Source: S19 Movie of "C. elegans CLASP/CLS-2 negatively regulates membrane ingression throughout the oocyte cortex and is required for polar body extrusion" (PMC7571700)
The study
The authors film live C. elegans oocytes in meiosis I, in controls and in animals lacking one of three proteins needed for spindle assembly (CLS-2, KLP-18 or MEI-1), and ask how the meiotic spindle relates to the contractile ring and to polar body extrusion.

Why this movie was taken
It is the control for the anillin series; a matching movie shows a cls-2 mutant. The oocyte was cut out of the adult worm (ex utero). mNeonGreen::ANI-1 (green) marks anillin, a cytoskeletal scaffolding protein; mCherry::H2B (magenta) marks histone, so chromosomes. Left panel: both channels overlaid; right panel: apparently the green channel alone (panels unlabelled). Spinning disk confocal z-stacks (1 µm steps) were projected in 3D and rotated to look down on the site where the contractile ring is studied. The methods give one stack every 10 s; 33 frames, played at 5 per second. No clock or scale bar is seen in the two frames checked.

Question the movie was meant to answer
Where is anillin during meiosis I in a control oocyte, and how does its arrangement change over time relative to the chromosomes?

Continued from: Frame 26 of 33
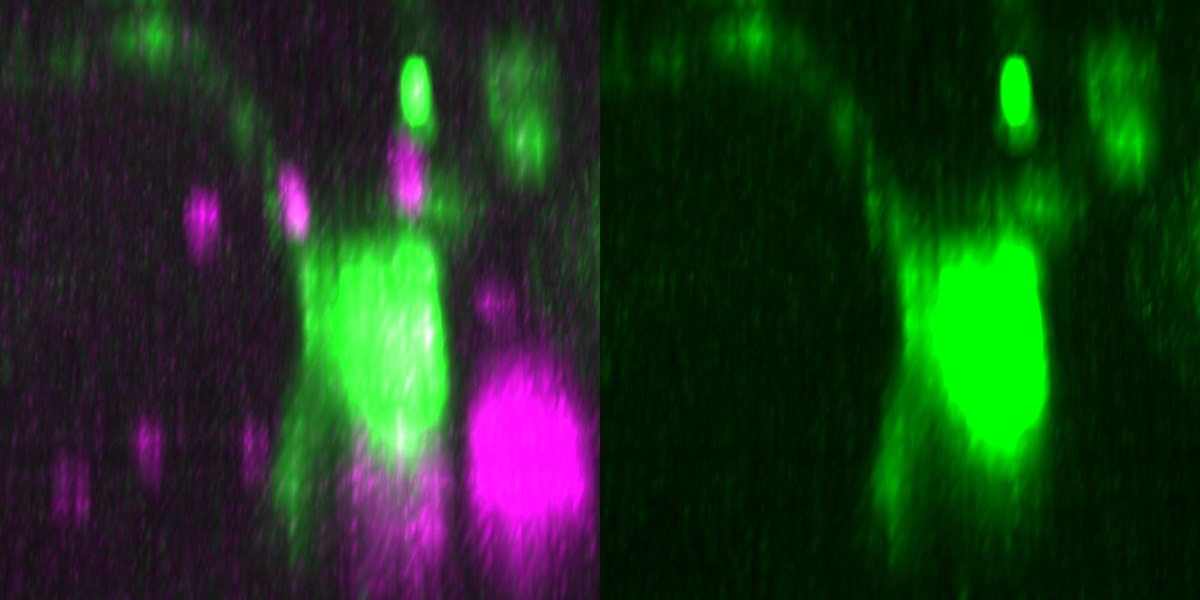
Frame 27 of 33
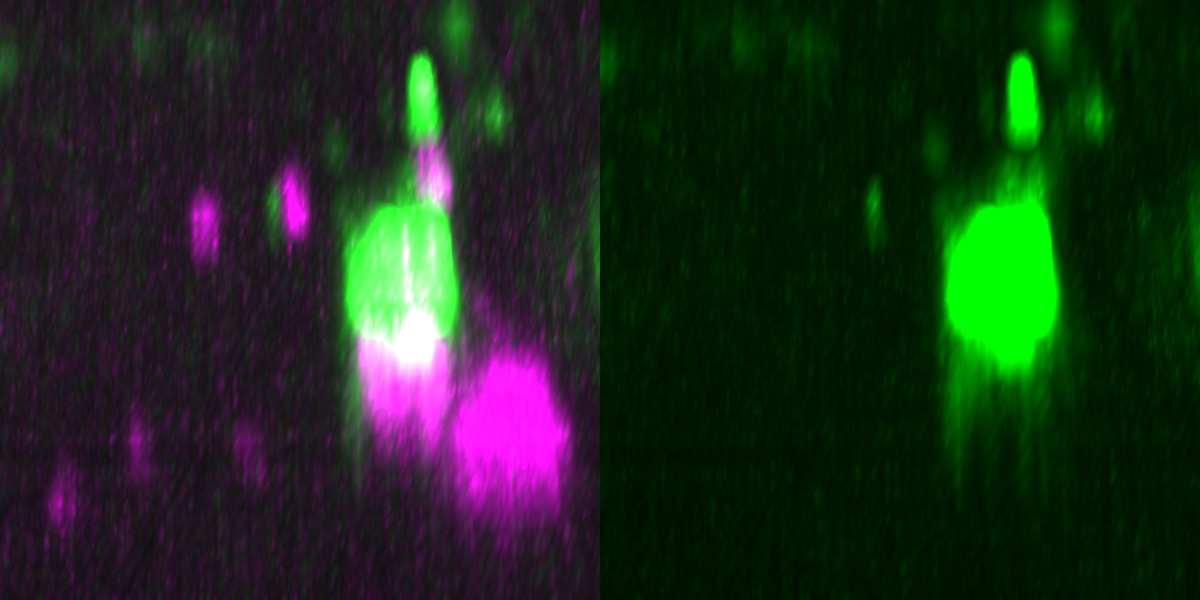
The division site has changed abruptly: within about 10 s the mNeonGreen::ANI-1 core shortens by about a fifth and narrows by about a tenth, while its far-flank strands almost vanish. This weakens my reading of the longer core as a ring becoming a tube, since tilting could lengthen and then shorten it in projection. Real compaction is also possible.

Anillin away from the core falls by nearly half, extending the fading of the strands, while several small H2B spots stay nearly in place and the core remains saturated, so simple bleaching is unlikely. Cortical anillin is probably dissociating as RhoA activity and contractility decline: in other control oocytes of this study, filmed at the cortex, anillin patches and strands also dwindle to fine specks. The suddenness here could still mean that some cortex shifted out of the projected depth. Faint trails remain around the core's end.

The formerly faint H2B set brightens as the core withdraws from it, so chromatin is probably being uncovered or shifting in depth. The other set almost meets it in projection, again favouring tilt over renewed chromosome association. The core adjoins one set rather than lying visibly between both, so sealing remains unproven.

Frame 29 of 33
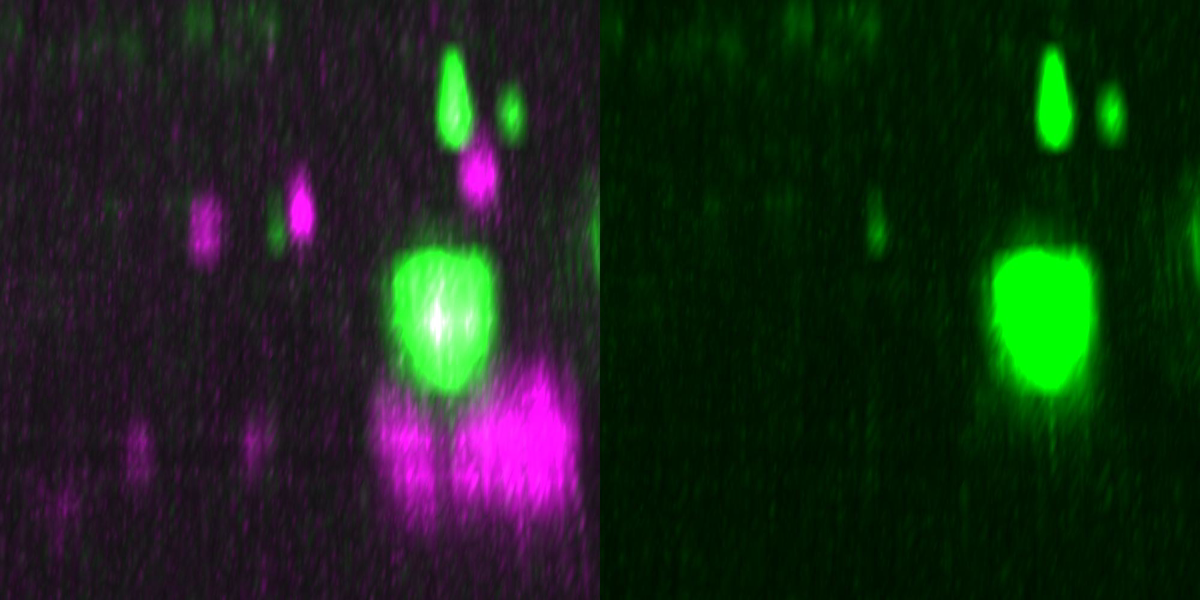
The division site is turning again, and its anillin core now sits above the junction between the two H2B sets. In the first 10 s the core rounds, its trailing wisps fade and the strong overlap with the fainter set disappears, while the two sets become a continuous H2B band. In the next 10 s the core and both sets shift together by about 40% of the core's length, so the core does not approach the chromosomes; sideways, however, it comes to lie over the cleft between the sets and tapers toward it, and the fainter set dims. Small H2B spots away from the site barely move, so the whole field has not drifted. Tilting or a depth shift is likely, but if those spots lie outside the oocyte, movement of the oocyte itself could also contribute.

I would therefore revise my last note's view that the core adjoins only one set: its position now fits a closed ring between the sets, though projection cannot prove it.

Cortical mNeonGreen::ANI-1 stays sparse while the core remains intense and loses about a quarter of its projected area, suggesting anillin is retained there, perhaps as midbody-like material. Sealing remains unproven.

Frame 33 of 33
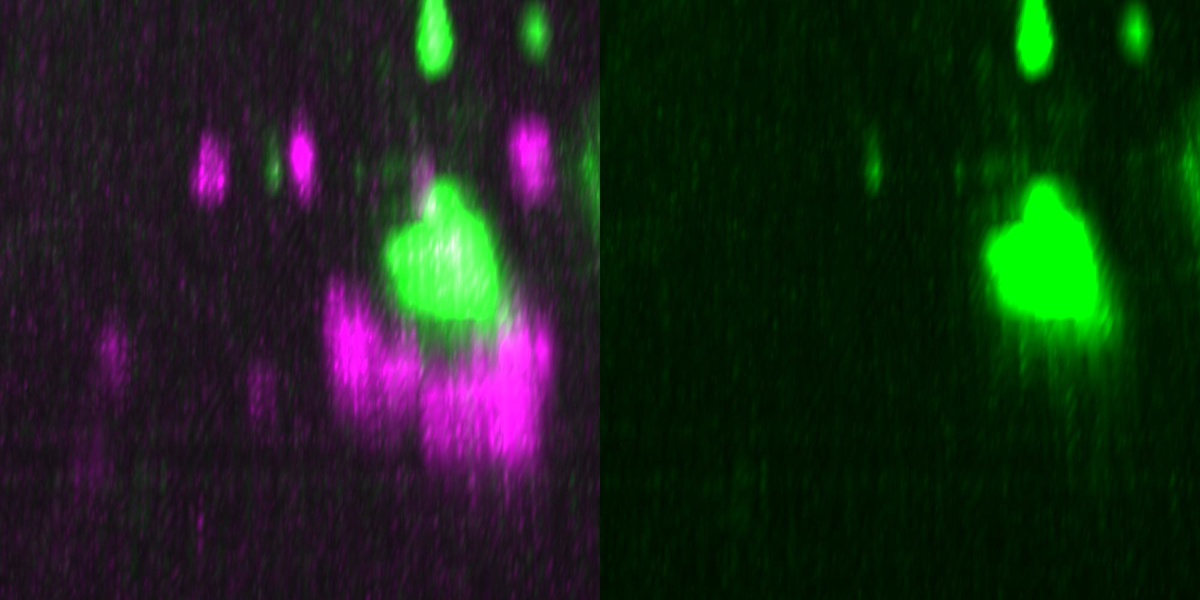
The oocyte ends the movie with anillin still concentrated at the division site and no further ring narrowing. Over the first 30 s, the cleft between the two H2B lobes reopens and the mNeonGreen::ANI-1 core settles across its mouth. In the last 10 s the lobes meet again in projection, so this opening and closing probably reflects tilt, not chromosomes parting and rejoining. Most of the final displacement is shared by distant spots, so it is movement of the whole oocyte or field.

The core broadens slightly and becomes lopsided, while a small H2B-positive tip shows at its far end in the last two frames, away from both lobes. It is about the size of the scattered H2B spots, so it is probably one of them overlapping the core; a little chromatin beneath or beyond the core cannot be excluded. The two lobes remain the best candidates for the two separated sets, with the core at the junction between them.

Across the movie, anillin goes from patches to a ring that closes into a persistent mass, while cortical anillin fades. This fits retention at a closed ring or midbody-like remnant, but neither a tube nor a sealed polar body is shown.

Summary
A *C. elegans* oocyte discards half its homologous chromosomes by closing an actomyosin ring around a spindle set against the cortex. Anillin scaffolds that ring. Times assume 10 s per frame.

At 0 s, mNeonGreen::ANI-1 forms faint patches around an anillin-poor zone holding the H2B mass. By about 80 s the patches join into a lopsided, nearly continuous ring, complete by 110 s. Its opening falls to less than half its diameter between 110 and 130 s, becomes a slit by 150 s and a seam by 170 s. Contraction probably packs existing anillin together while more is recruited.

The H2B mass shows two lobes from about 60 s, then looks compact within the opening at 110 s, probably because the spindle is seen end-on. By 170 s two sets are clearly apart, one clear of the anillin and one overlapping it, which places the oocyte in anaphase I.

From 190 s anillin persists as a solid mass. Strands around it first brighten and converge on the site, peaking near 230 s, then fade, with most cortical signal gone by 260 s. The site then turns and shifts, so later chromosome spacing is unreliable. Membrane sealing and a finished polar body are not shown.

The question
The movie answers this partly. Anillin's sequence is clear: cortical patches around the chromosomes (frame 1), a ring encircling them in projection (frames 9–12), rapid closure (frames 14–18), a compact mass fed by cortical strands (frames 20–25), then the mass alone beside or overlapping chromatin (frames 27–33).

Its relation to the two chromosome sets is less certain. Frames 18–20 fit a ring closing between them, with one set exposed and the other overlapped, and from frame 29 the mass sits at the junction of the two lobes. In a control oocyte of this study filmed with myosin, the two sets lie on either side of the closed ring. However, the projection lacks depth, so I cannot say which set is outermost. Reshaping of the ring into a tube is not resolved, because saturation would hide a lumen.

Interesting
1. The ring assembles and closes unevenly: its heavy arc (frame 12) advances furthest. This could reflect local RhoA activation or spindle tilt, as viewing angle may exaggerate it. Confidence is moderate. Image several oocytes with a RhoA sensor and myosin, and compare arc position with spindle angle in undistorted stacks.

2. Anillin stays at the closed site while the strands around it peak (frame 24) and then disappear (frames 25–27). It may be held in a midbody-like structure after contractility falls. Other control oocytes of this study, filmed at the cortex, also lose their cortical anillin, which favours real dissociation. Confidence is high for persistence at the site, moderate for cortical loss, since some cortex may have left the projected depth, and low for the mechanism. Photobleach the mass and the cortex to compare turnover, and co-image septins, central spindle proteins and a membrane marker.

3. A bright anillin body away from the ring, with some H2B signal, persists throughout. It could be a cortical remnant, attached material from dissection, or bleed-through or autofluorescence. Confidence in its identity is low. Image unlabelled and single-label oocytes, in utero and ex utero, with DNA and membrane dyes.

